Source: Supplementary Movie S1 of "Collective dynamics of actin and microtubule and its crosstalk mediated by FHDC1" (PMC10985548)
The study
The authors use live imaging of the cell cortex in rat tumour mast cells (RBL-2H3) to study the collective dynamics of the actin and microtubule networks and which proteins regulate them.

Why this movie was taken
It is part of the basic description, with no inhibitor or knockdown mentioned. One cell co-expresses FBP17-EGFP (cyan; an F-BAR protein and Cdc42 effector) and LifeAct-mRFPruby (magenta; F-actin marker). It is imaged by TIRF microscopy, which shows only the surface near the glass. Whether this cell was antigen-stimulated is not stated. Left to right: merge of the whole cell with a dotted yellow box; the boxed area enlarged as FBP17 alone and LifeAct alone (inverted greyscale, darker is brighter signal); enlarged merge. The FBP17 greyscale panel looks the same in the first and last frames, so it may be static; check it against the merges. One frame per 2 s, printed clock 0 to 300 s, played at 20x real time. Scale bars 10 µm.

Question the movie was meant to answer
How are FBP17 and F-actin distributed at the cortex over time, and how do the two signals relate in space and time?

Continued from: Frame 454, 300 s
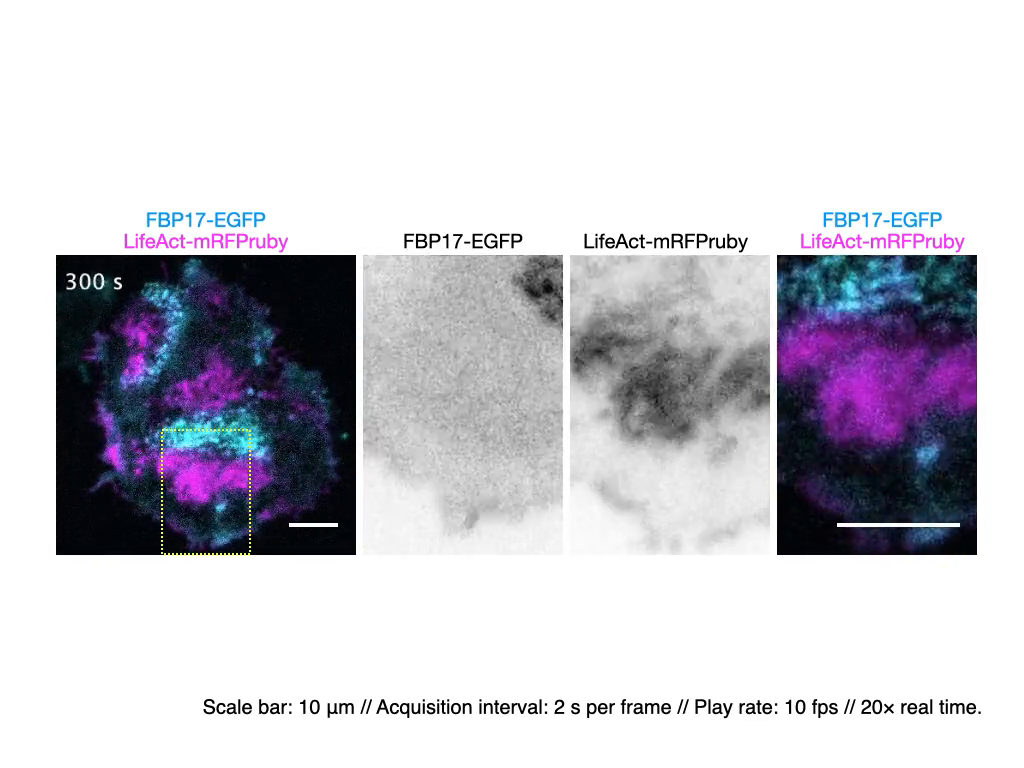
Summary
The cortex behaves as an excitable sheet. FBP17 gathers on a patch of membrane, F-actin assembles there, FBP17 leaves, and the actin disassembles before the patch fires again. In other work FBP17 activates N-WASP upstream of Arp2/3 (PMC11378572). A delayed inhibitor probably ends each pulse. F-actin may contribute, but is unlikely to be the only one: in these cells active Cdc42 still makes waves, with a longer period, after cytochalasin removes detectable actin waves (PMC11378572), and a PI(3,4)P2 marker persists until FBP17's next cycle (PMC13281794). This movie tests none of these steps.

At 0 s FBP17 and F-actin occupied neighbouring zones, and by 8–24 s these were clearly phases of a moving wave. The middle of the box fired nine times, at about 18, 54, 86, 124, 152, 184, 220, 254 and 288 s, at intervals of roughly 28–38 s (mean about 34 s). FBP17 stayed about 6–8 s at a site and F-actin about 13–18 s. Boxed fronts mostly travelled inward at roughly 0.6–1 µm/s, with some near-synchronous firings, and zones elsewhere cycled out of phase. Fronts from different regions repeatedly ran together. Joined fronts vanished by about 84, 182 and 214 s, with F-actin filling in; the pair joined at 300 s is unresolved. The rhythm persisted to the end.

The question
The movie clearly answers how the two proteins are distributed and ordered. Both form recurring travelling waves, and FBP17 leads F-actin at each site. F-actin reaches half its rise about 6 s after FBP17 does, close to the roughly 5 s implied by earlier FBP17–Arp3 and Arp3–LifeAct lags (PMC11378572). It peaks roughly 8–10 s after FBP17, when FBP17 has largely gone, so the two look complementary in most single frames. The onset at 10–16 s shows FBP17 spreading before F-actin, and all nine boxed firings repeat the order. The movie does not show that FBP17 causes actin assembly or that actin removes FBP17. It covers one cell, with stimulation unstated.

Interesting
1. Fronts that meet annihilate, and FBP17 returns where F-actin has fallen to about a tenth of its local peak. Both fit a refractory wake. Sure of the pattern, unsure whether F-actin or a lipid sets refractoriness. Front speed did not clearly depend on the preceding interval; with eight intervals the trend was weak. Test: image FBP17, F-actin and PI(3,4)P2 together through collisions, with and without cytochalasin.

2. Waves in the box stop about 5–7 µm short of the cell edge. That membrane keeps diffuse FBP17 signal, so it is probably within TIRF range, but shows only weak, occasional activity. FBP17 fires right at the left and upper margins, so this is local rather than a rule for edges. The boxed margin may lack Cdc42 activation or phosphoinositides, or be under different tension. Sure of the pattern, unsure of the cause. Test: image Cdc42 and phosphoinositide sensors, and alter tension osmotically.

3. All nine boxed waves begin in the outer or middle part of the box and travel broadly inward from shifting start sites, the eighth almost synchronous and drifting sideways. This suggests a preferred initiation region rather than a fixed pacemaker, though a gradient of local phase could give the same direction. Elsewhere a zone moved outward from the cell centre (288–300 s), so the cortex is not one-way. Fairly sure for this region. Test: map origins over longer movies, and activate Cdc42 optogenetically farther inward to see whether boxed waves reverse.

